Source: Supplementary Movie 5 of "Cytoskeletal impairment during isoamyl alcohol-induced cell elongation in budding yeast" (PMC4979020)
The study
The authors treat haploid Saccharomyces cerevisiae with isoamyl alcohol (IAA), a fusel alcohol already known to induce filamentous growth, and examine microtubules, actin and the proteins that link them.

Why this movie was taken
It belongs to a set following GFP-fusion proteins in single living cells with and without IAA. The strain is EY0986/GFP-Kar9; GFP fluorescence reports Kar9, a protein that with Bim1 and Myo2 links cytoplasmic microtubules to actin. Cells were grown 16 h in YPD with or without 0.5% IAA, then filmed on YPD agar with or without 1% IAA. The supplement lists this movie as with IAA and Movie 6 as without, but the main text cites Movie 6 for elongating cells, so the treatment here is uncertain. Single small panel, transmitted-light-like grey image; one frame every 2 min, printed clock 0 to 98 min. No scale stated for the movie.

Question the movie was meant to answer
Where is the Kar9 signal in the cell and bud, and does its position change over time?

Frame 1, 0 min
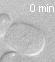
The central cell is a haploid budding yeast with no bud visible yet, so it is probably in G1 or only just committing to a new cycle. Its wall forms one smooth, broad oval, shaded dark along one flank and bright along the other by the transmitted-light optics. The neighbours pressed against it are probably relatives from the same small colony.

In other work on yeast, a cell choosing a bud site polarises Cdc42, and formins then build actin cables that converge on that site. Kar9 binds Bim1 at the plus ends of cytoplasmic microtubules, mainly those from one spindle pole body. Myo2 carries Kar9 along the cables, pulling the microtubule toward the bud so that the spindle lines up with the mother-bud axis. GFP-Kar9 should therefore appear as a small spot that travels ahead of, or into, a growing bud. The experiment asks whether isoamyl alcohol disturbs this link while cells grow filamentously, although this cell's treatment is uncertain.

No distinct Kar9 focus stands out in the central cell: the cytoplasm has only faint mottling, as organelles or vacuole edges would give. The bright dot inside the lower neighbour's edge could be Kar9 or a refractile granule; this single grey image cannot separate them.

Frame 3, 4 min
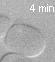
The central cell is probably beginning to bud, because its wall changes at one place on the side facing the upper neighbour. The dark wall line is complete at 0 min but weakens sharply over a short stretch at 2 min, and by 4 min a faint dark cap lies just outside that stretch. This would be the moment when polarised secretion pushes new, thinner wall outward. The rest of the outline keeps its size. The focus also shifted, so the exact start of emergence is uncertain.

A soft, broad patch appears inside the cell at 2 min, about a quarter of the way in from this wall, and lies at nearly the same place at 4 min. It is clearer than the surrounding mottling in both frames, so it may be Kar9 on a microtubule tip or at the spindle pole, out of focus; an organelle could look the same. The lower neighbour's dot is about as strong at 2 min as at 0 min and has gone by 4 min, while the spot in the upper neighbour has faded by 2 min. A microtubule tip can leave the focal plane that fast, since cytoplasmic microtubules grow, shrink and sweep within minutes, but so can a granule when focus changes.

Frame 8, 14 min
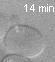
The bud is now growing, with a Kar9-like spot working beneath its base. The gap in the wall facing the upper neighbour stays at one place, and the bud's faint dark cap stands clear of it by 8 min. The bud then reaches from about a quarter of the mother's depth at 8 min to about a third at 14 min, as expected while secretion is directed to its tip.

The soft patch inside the mother is weaker at 6 min, and a bright spot appears just inside the gap at 8 min and stays at 10 min, with a weaker one possibly in the bud. The spot is brightest and deeper in the mother at 12 min, about a quarter of the way in, then shows as a short, paired streak near the gap at 14 min. This back-and-forth fits Kar9 on a microtubule tip that Myo2 draws toward the bud and that retreats when the microtubule shrinks or detaches; in other work Kar9 stays on shrinking as well as growing tips (PMC9859758). Kar9 near a spindle pole, or different spots coming into focus, remain possible. The lower neighbour's bright spot also returns at 10 and 12 min.

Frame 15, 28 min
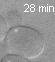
The bud keeps lengthening while the Kar9 spot stays on the mother's side of the neck. The bud reads as rounded by 18 to 20 min and extends from about a third of the mother's depth at 14 min to about half by 28 min. Its edge is blurred, but the outward movement is steady over these frames, so secretion is probably still feeding it. At 28 min the mother's wall line looks unbroken across the bud's base; a bud growing like this must still be open to its mother, so a complete line there can come from focus alone.

The spot is mobile but confined to this end of the mother. At 16 min it is a short streak with its brighter end inward, at 18 min a dot near the side wall, and by 20 min it is back beneath the neck with a faint extension toward it. It dims at 24 min, recovers by 26 min, and sits closer to the wall by 28 min. This supports Kar9 on a short, sweeping cytoplasmic microtubule or at its spindle pole, probably holding the nucleus near the neck before anaphase. No clear spot enters the bud, but an out-of-focus one could be missed, and the dimming may also be focus.

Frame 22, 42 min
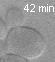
The bud keeps growing and is now a clear rounded dome, a little under half the mother's width. It lengthens from about half to a little over 60% of the mother's depth, and its sides have spread, as expected if actin cables are still delivering secretory vesicles to it. It is only slightly longer than wide, so it shows no strong filamentous elongation so far.

The Kar9 spot reaches the neck twice in quick succession. It sits in the gap in the mother's wall at 30 min, is back inside the mother as a bright, compact dot at 32 min, and at 34 min is a short bar beneath the gap, pointing into it. These excursions within 2 min steps support a microtubule tip being drawn to the neck and then released or shortening, more than a stationary spindle pole. The spot then weakens: a diffuse patch below the neck at 36 min, a faint dot or streak at 38 to 40 min, nothing distinct at 42 min. The lower neighbour's spot also fades, so defocus or bleaching is likelier than Kar9 loss. No spot is resolved in the bud, and anaphase cannot be judged.

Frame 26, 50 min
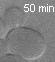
The bud is now broadening more than it lengthens. Its outline spreads to roughly half the mother's width, while its length rises only from a little over 60% to nearly 70% of the mother's depth. This fits the switch from tip-directed to isotropic growth, which in other yeast work follows mitotic Cdk1 activation as actin and secretion spread around the bud surface. Some of the widening may be focus, but the bud is about as wide as long, so it is not filamentous.

A Kar9-like signal is now probably on the bud side of the neck. Nothing distinct shows at 44 min, then a diffuse patch lies in the lower bud at 46 min. Only a weak remnant of it is left at 48 min, when the brighter mark near the neck coincides with the bud's own side wall. A compact spot sits just beyond the neck at 50 min. A microtubule tip drawn into the bud and then shortening would do this, as would a spindle pole entering it, but the two signals may not be the same structure. The lower neighbour's spot briefly returns at 44 min, making defocus likelier than bleaching for the earlier fading.

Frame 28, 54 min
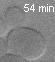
The Kar9-like spot leaves the neck within one interval: it sits just beyond the neck at 50 min, is gone from there at 52 min, and has not clearly reappeared in bud or mother at 54 min. A microtubule tip that shortened or swung out of focus would do this. A spindle pole body entering the bud is less favoured, because it should persist near the neck or move deeper into the bud, but defocus could hide either. The 50 min position therefore does not show that the spindle entered the bud.

The bud remains a broad dome open to the mother. The dark wall line looks nearly continuous across the neck at 52 min, but the gap is back at 54 min, so this is probably focus rather than a septum, and cytokinesis is not indicated. The bud's sides are sharper at 54 min and its far cap is barely farther out, consistent with slow or continuing isotropic growth, though too small a change to separate from focus.

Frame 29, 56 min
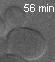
The mother and bud show no clear new step over these 2 min. The bud's length and width change by no more than focus would give, so growth is either slow or too small to resolve in one interval. The dark wall line again runs almost unbroken across the neck, as at 52 min, though it is much weaker there than in the mother's free wall. The line was more complete at 28 min, when the bud was still growing through that opening, so focus explains this better than cytokinesis unless the closure persists.

No distinct Kar9 spot has returned at the neck, in the bud or in the mother. The faint short streak beside the base of the bud lies where the bud's side wall meets the mother, so it is wall contrast rather than Kar9. Kar9 could be on a microtubule tip outside the focal plane or too dim to detect. The whole panel also darkens, background included, so the dimmer cell does not indicate Kar9 loss. Spindle position and anaphase remain unresolved.

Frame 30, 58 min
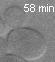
The neck probably remains open, and the mother and bud show no clear new step over these 2 min. The dark wall line that ran almost unbroken across the bud's base at 56 min is faint and interrupted again along part of it at 58 min. Its closure therefore did not persist, which supports the focus explanation over a finished septum, although a forming one could not be seen this way. The bud's far cap sits at most marginally farther out, within the variation that focus alone produces, so continued growth cannot be confirmed.

No distinct Kar9 spot has returned in the mother, neck or bud; the faint streaks inside the mother are no stronger than its mottling. The whole panel brightens again without revealing a focus, so the overall dimming at 56 min was not what hid it. Kar9 may be on a microtubule tip or spindle pole outside the focal plane, or too weak to resolve, and mitotic stage remains undetermined.

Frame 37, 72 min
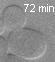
The bud is now a large, nearly round daughter joined to its mother through a neck much narrower than either cell. Its lengthening has almost stopped: it holds at a little over 70% of the mother's depth from 58 to 66 min, while its sides spread slightly. The small step outward at 68 min comes with a focus change that also alters the mother's outline, so it is not good evidence of growth. That refocusing brings out the bud's near side, which meets the mother's wall at a distinct notch, but it does not date any constriction. The dark line across the neck is weak throughout, strengthens briefly at 64 min and is faint again from 68 to 72 min, so a completed septum is not shown. There is still no filamentous elongation.

A distinct spot appears just inside the bud's far cap at 64 min and is no longer distinct by 66 min. It may be Kar9 on a microtubule tip reaching the distal cortex, where Myo2-driven transport along actin would take it. One appearance cannot exclude a granule, and no spot marks the neck at 72 min, so spindle position remains unresolved.

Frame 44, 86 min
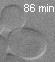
The mother and daughter may be approaching or undergoing cytokinesis, with growth of the bud largely finished. The daughter's length and width are unchanged since 72 min. In other yeast work, mitotic exit redirects actin and secretion from the bud surface to the neck, where the actomyosin ring contracts and a chitin-rich septum is built alongside it (PMC11433125).

The neck boundary itself gives little support. The dark line across the neck strengthens gradually from 74 to 80 min, nearly vanishes at 82 min, and returns at 84 min, when the mother's contour can be followed beneath the daughter. It is slightly weaker again at 86 min and never matches the free wall. A septum under construction would not come and go in 2 min, so focus still controls what is seen here. The cells remain attached.

No Kar9 spot persists in mother, neck or daughter. The regular stripes in the mother's centre at 86 min are compression, not a spindle, so neither Kar9's position nor completion of anaphase can be read here.

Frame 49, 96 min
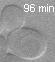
The mother and daughter may now be divided by a septum, but the boundary does not prove it. It is weak at 88 to 90 min, then can be followed across the neck from 92 to 96 min. It also looks straighter, with dark and bright edges side by side at 94 and 96 min. Two walls built against each other would look like this, as would the daughter's lower wall overlapping the mother's. Even now the line is only about half as strong as the mother's free wall. It was stronger at 28 min, when the bud was still growing through an open neck, so a visible line alone cannot report septation.

The daughter's far cap stays put, so growth remains paused or very slow, and the cells stay in contact. In other yeast work, the primary septum must be digested before the two cells can separate (PMC11433125).

No compact Kar9 spot returns. The faint oblique streaks below the boundary in the mother at 94 and 96 min could be vacuole edges or compression, and cannot be assigned to Kar9.

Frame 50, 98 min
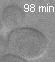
The mother and daughter remain side by side, and this last interval shows no clear separation step. The mother's outline now bulges toward the daughter, with a weak, partly interrupted stretch where the straight boundary lay at 96 min. A cell rounding up after septation could look like this. However, the daughter's edges fade at the same time, the lower neighbour's wall appears farther along the mother's flank, and the daughter looks as short as it did at 66 min, before the focus changed. A focal shift therefore explains the new outline better, and whether a septum is complete stays open.

No distinct Kar9 spot is visible in either cell. Over the movie, the Kar9-like signal was mobile, mostly on the mother's side of the neck during early bud growth, with brief possible appearances in the bud. Its later absence may reflect focus or weak signal. The daughter ended round rather than elongated, so this cell showed no filamentous growth, whatever its treatment.

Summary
A budding yeast cell must place its spindle across the neck before it divides. In other work, Kar9 with Bim1 marks the tips of cytoplasmic microtubules, and Myo2 carries them along actin cables toward the neck before anaphase (PMC3983083). Here the mother has no visible bud at 0 min. Its wall weakens at one place at 2 min, and a bud stands clear of it by 8 min, beside the upper neighbour. The bud reaches about a third of the mother's depth at 14 min, half at 28 min and nearly 70% at 50 min, then broadens into a round daughter. Its lengthening has almost stopped by about 58 min.

A soft patch inside the mother at 2 to 4 min may be Kar9 out of focus. A distinct Kar9-like spot appears beneath the bud at 8 min, moves about that end of the mother, and reaches the neck at 30 and 34 min, withdrawing at 32 min. Brief possible bud-side signals follow at 46, 50 and 64 min; later none is resolved. A boundary crosses the neck most clearly at 92 to 96 min, but a similar line appeared while the neck was open, so septation is possible, not shown. The cells stay in contact.

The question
The movie answers this partly. From 8 to about 40 min the Kar9-like signal lies mostly in the mother, near the neck, and its position does change: it is deeper at 12 min, near the side wall at 18 min, at the neck at 30 min, withdrawn at 32 min and back beneath the neck at 34 min. Possible bud-side positions are the lower bud at 46 min, just beyond the neck at 50 min and near the far cap at 64 min. These are brief and may not be one structure. After that, focus or weak signal prevents an answer. Because fluorescence and transmitted light share one grey image, the spot's identity is inferred. The companion Movie 6 of the same strain shows a clearly elongated cell, with its Kar9-like spot staying near one flank of one end for about an hour. That fits Movie 6 being the treated cell and this one the untreated, but one cell each and uncertain labels cannot show an effect of isoamyl alcohol.

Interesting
First, the spot reaches the neck, withdraws and returns in 2 min steps (30 to 34 min). This could be repeated capture and release of a microtubule tip before stable spindle alignment; in other work Kar9 follows both growing and shrinking tips (PMC9859758). Confidence is moderate for movement, low for mechanism. Imaging GFP-Kar9 with red tubulin and Spc42 every few seconds, in z-stacks, would test it.

Second, the spot is rarely seen after 50 min, while the bud is large. In other work dynein becomes active at anaphase onset and pulls the spindle pole into the bud (PMC6754230), so Kar9's role may be ending; that Kar9 leaves the tips here is a guess. The compact spots at 50 and 64 min are about as strong as that at 30 min, and the spot in Movie 6 returns after about 35 min of mostly unresolved signal, so defocus may explain more than bleaching. Confidence is low. Measuring Kar9 intensity against spindle length, with and without dynein, would separate these.

Third, the daughter almost stops lengthening by about 58 min yet remains in contact with its mother at 98 min. Secretion may have shifted to the neck for septum building, with wall digestion still to come. Confidence is moderate for the pause, low for the cause. Myo1 and Chs2 reporters, a membrane dye and a *cts1* mutant would time ring contraction, closure and separation.

